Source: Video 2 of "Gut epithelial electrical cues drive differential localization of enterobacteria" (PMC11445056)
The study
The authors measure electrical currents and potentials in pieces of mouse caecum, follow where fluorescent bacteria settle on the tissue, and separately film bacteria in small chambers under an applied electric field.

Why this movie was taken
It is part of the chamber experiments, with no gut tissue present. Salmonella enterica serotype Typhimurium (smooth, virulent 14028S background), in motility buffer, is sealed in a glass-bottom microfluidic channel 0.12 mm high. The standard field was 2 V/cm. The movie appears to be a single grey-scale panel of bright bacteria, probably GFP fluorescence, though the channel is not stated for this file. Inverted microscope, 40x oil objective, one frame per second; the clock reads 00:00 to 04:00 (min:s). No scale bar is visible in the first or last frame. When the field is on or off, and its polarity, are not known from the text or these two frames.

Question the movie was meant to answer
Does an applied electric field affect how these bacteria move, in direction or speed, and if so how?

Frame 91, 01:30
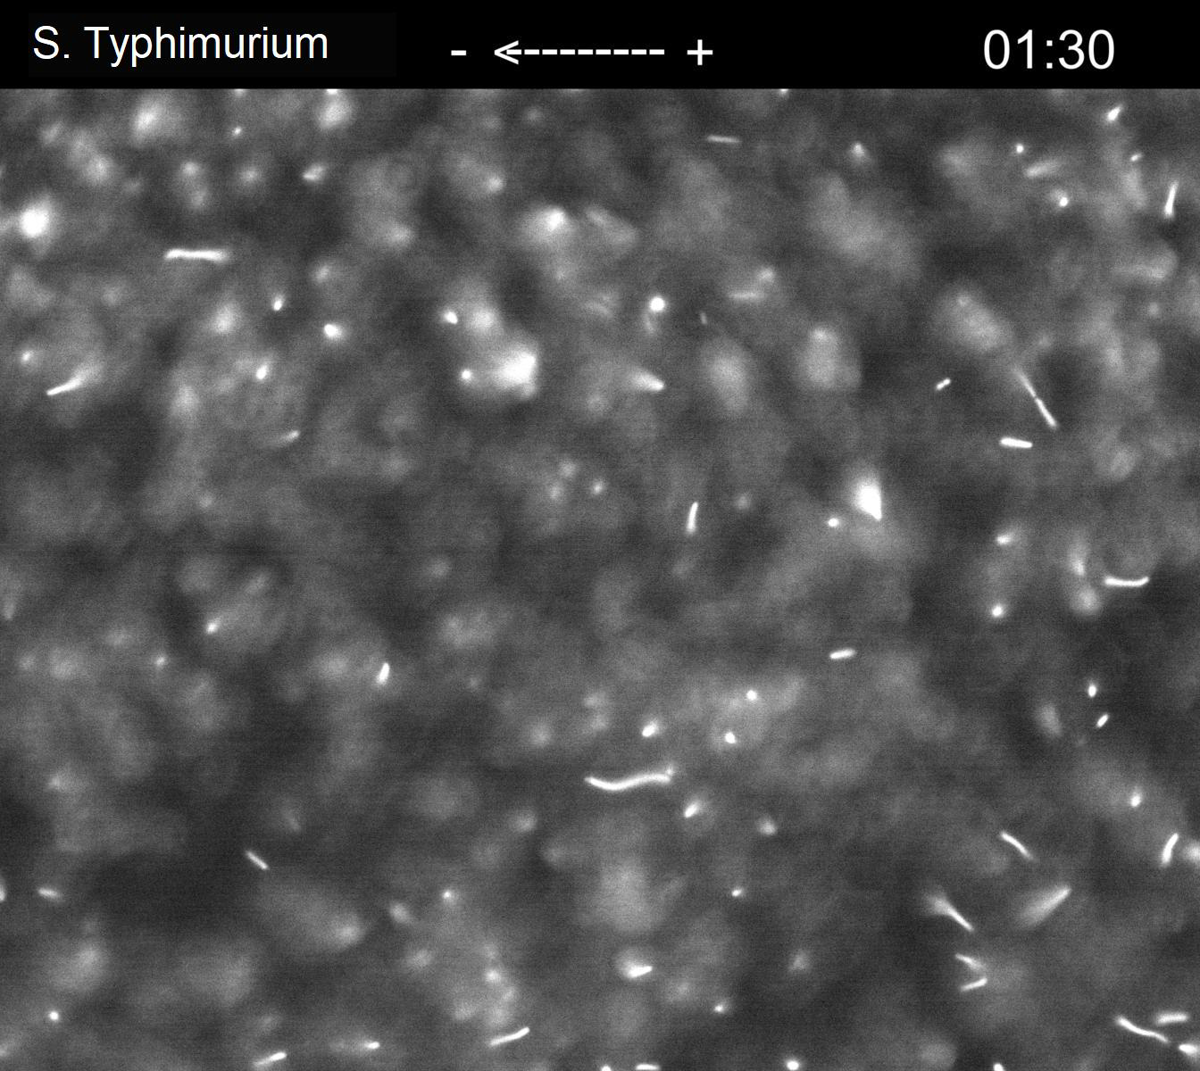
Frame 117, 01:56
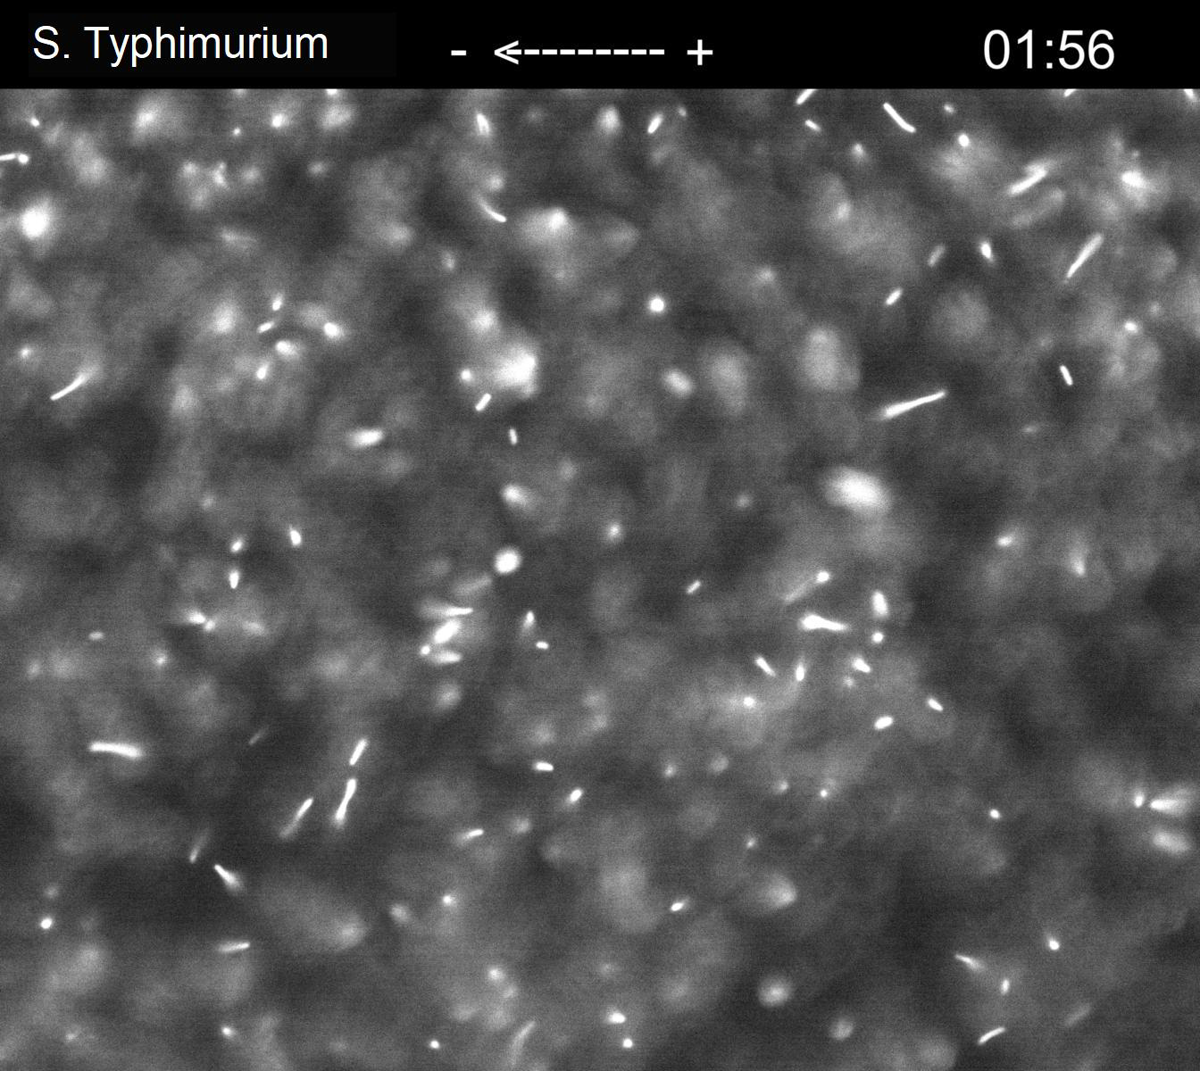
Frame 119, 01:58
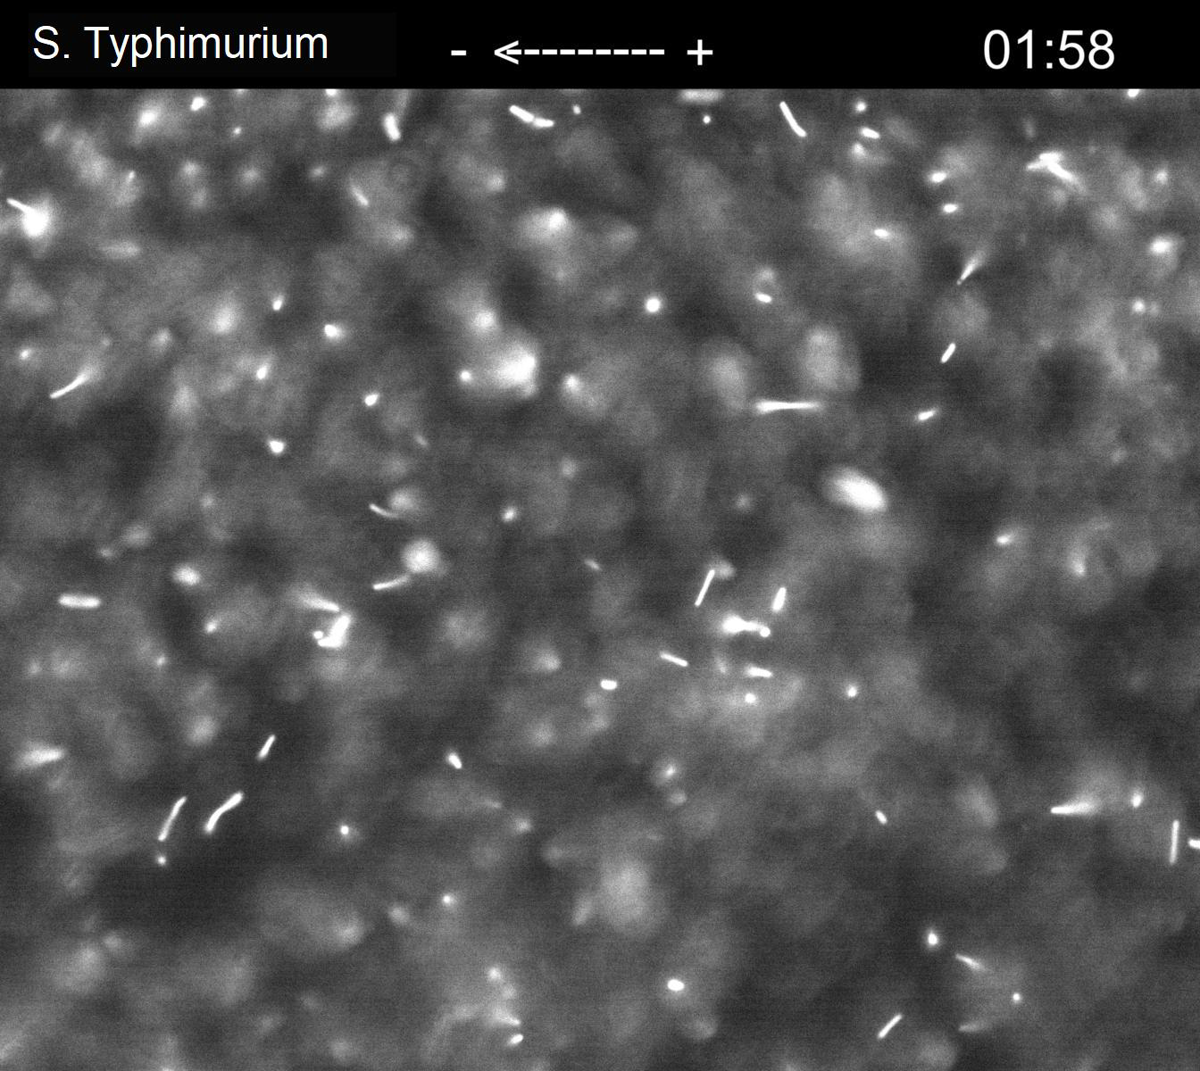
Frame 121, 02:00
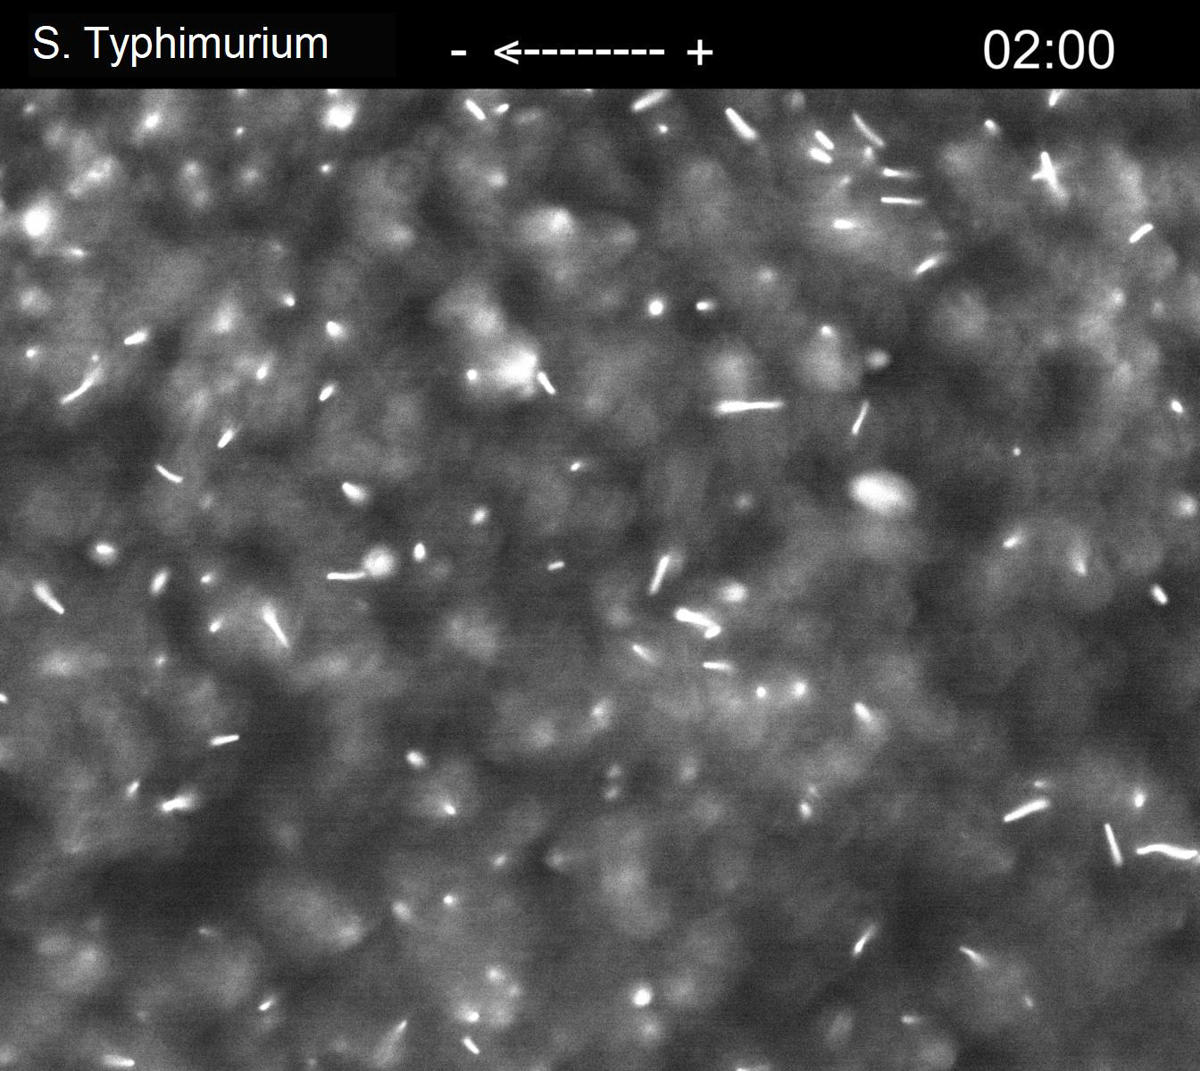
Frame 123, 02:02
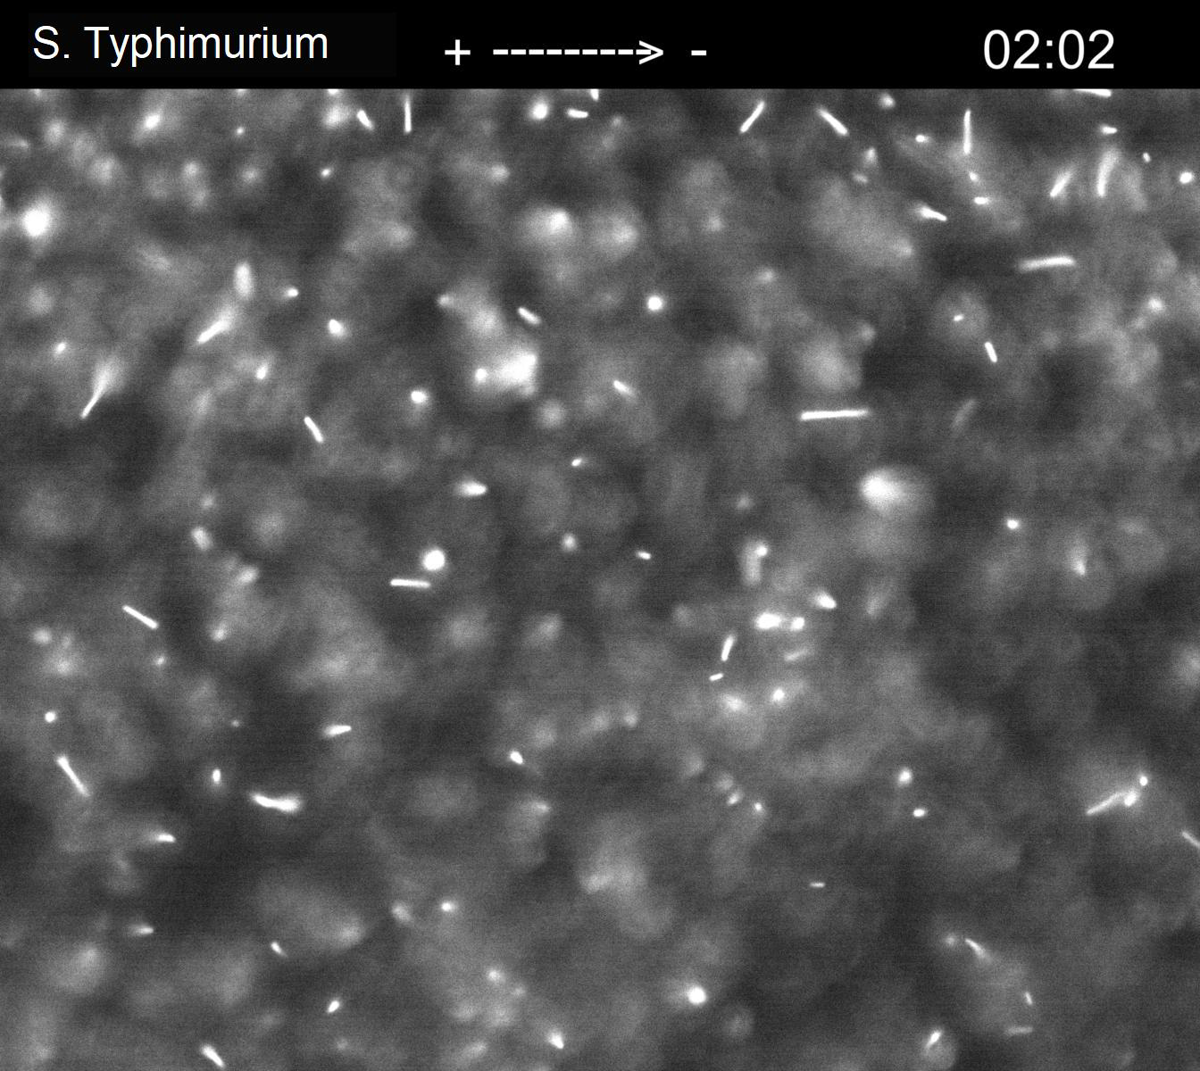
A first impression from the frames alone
Whole population drifts to the negative electrode, sideways as easily as end-on, and reverses with polarity. Seen: after 01:01 free rods shift together toward the negative side. They turn over at 02:00-02:01 and stop soon after the arrow disappears at 03:01. Steep rods translate sideways without turning around. Known: negatively charged cells pulled directly by the field should go to the positive side, while water along negatively charged glass usually flows to the negative side. Inference: cells are mainly carried, not steered. The companion films (E. coli to the positive side in the same mixture, slow beads) argue that cell surface or flagella also matter, so the sign of this response is the main unexplained result.

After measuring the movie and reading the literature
Electric field carries Salmonella sideways, not swimming
In an electric field, loose Salmonella slide together toward the negative electrode at nearly the same speed whichever way they point, reverse within about a second when polarity is swapped and stop when it is switched off, so most of this movement is not swimming along the body, although what carries them was not tested.

What cannot be shown comes first: none of these films contains free killed, paralysed or flagella-less Salmonella under the field, or tracers mixed with them. The motion is measured; its cause is inferred.

With no field, free Salmonella jitter in place. With it, they slide together toward the negative electrode while stuck cells stay. Displacement maps show two groups, one at zero and one near 45 px/s that changes sign with polarity and disappears afterwards. Reversal takes about one frame interval. The observation is confirmed.

A swimmer pushes along its long axis, so a rod lying across the field should make little headway. I tracked rods over three frames without assuming any drift. In the main movie all 26 moving steep tracks (14 left, 12 right; 8 more were still) went to the negative side, at about 0.9 of the speed of aligned rods; false tracks were zero. The mixed movie gave 30 of 30 and the cheB movie 20 of 20. Tracks overlap and are not all separate cells. Most of the motion is therefore not along the body. 'As easily' is slightly too strong, because aligned rods are 4-13% faster in these tracks, and 'not steered' is wrong in part, because bodies line up partly with the field and lose this when it ends. That agrees with the paper's flagella trailing toward the anode. With the field off, matched rods show only Brownian-like jitter, though fast swimmers among the unmatched quarter remain possible.

Water flow along the walls would suit the direction. Beads go to the cathode in 99 of 138 tracks and to the anode in none, although the text says anode. But beads move only about 0.3 um/s, B. subtilis does not speed up, the main movie shows no clear shear, and E. coli goes the other way beside Salmonella. Flow alone fails; a cell-specific pull is needed, and I give wall flow only even odds of setting the sign.

The paper plots direction and speed (Fig. 5) and explains the sign by Adler's orient-and-swim model, so the sign is not unexplained there. It rejects flow because the chamber is sealed. Its flagella-less film is an immobile carpet before and during the field and cannot test free non-swimmers. The body-angle result was not found in the paper; the classic galvanotaxis papers could not be opened. Electrokinetic drift is a known kind of effect, so the value is a caution about calling this drift taxis.

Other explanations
1. Orient-and-swim (Adler model, the paper's reading) as main term: about 15%. For: partial alignment, flagella trail on the anode side (ED Fig. 6), aligned rods slightly faster, mutants reported unresponsive. Against: 76 of 76 moving steep tracks at near-full speed; no swimming seen with the field off; mutant film is a carpet that stays still on and off. Cells whose flagella point along the field while the body lies across it could partly evade the angle test; ED Fig. 6b shows one such body.
2. Pure water flow equal for all particles: about 3%. Against: E. coli and Salmonella part in one field of view.
3. Direct electrophoresis without flow: under 5%. For: species difference. Against: Salmonella is described as negative and fixed cells reportedly go to the anode at higher field.
4. Stage drift, splice or label error: under 2%. Background shifts at most about 2 px. A polarity-label error would flip signs, not the species opposition.

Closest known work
Nearest opened: PMC11445056, same movies. Same: direction, speed, opposition to E. coli. Differs: reads it as flagella-driven galvanotaxis and rejects flow. Left as new: the body-angle test and the bead direction in the movie.
PMC6189992 (opened at matching passages): current and motility of P. aeruginosa and E. coli, mentions electro-osmotic forces as a possible driver; no Salmonella, no angle test.
Adler-group galvanotaxis (paper's ref. 28): known only as the source paper describes it; not found, not opened, so prior tests of this kind cannot be excluded.
PMC6456179 and PMC12632270: abstracts only; macrophages in fields, and non-electrical surface movement.

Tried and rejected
Stage drift and splices as cause. Motion blur as main cause of alignment. Free movers in Video 4: texture matching found 0.00 moving on and off, against 0.42-0.51 in Video 5; residual tracking also found no drift, so the null holds for the carpet only. Shear in the main movie: none clear. E. coli angle test: too few tracks. Video 7 speed map in a check was clipped at 12.7 um/s, replaced by; a check tracks favour sharp elongated cells. Checks lost printed output and were redone (26, 30). Scales of Videos 4 and 5 not calibrated.

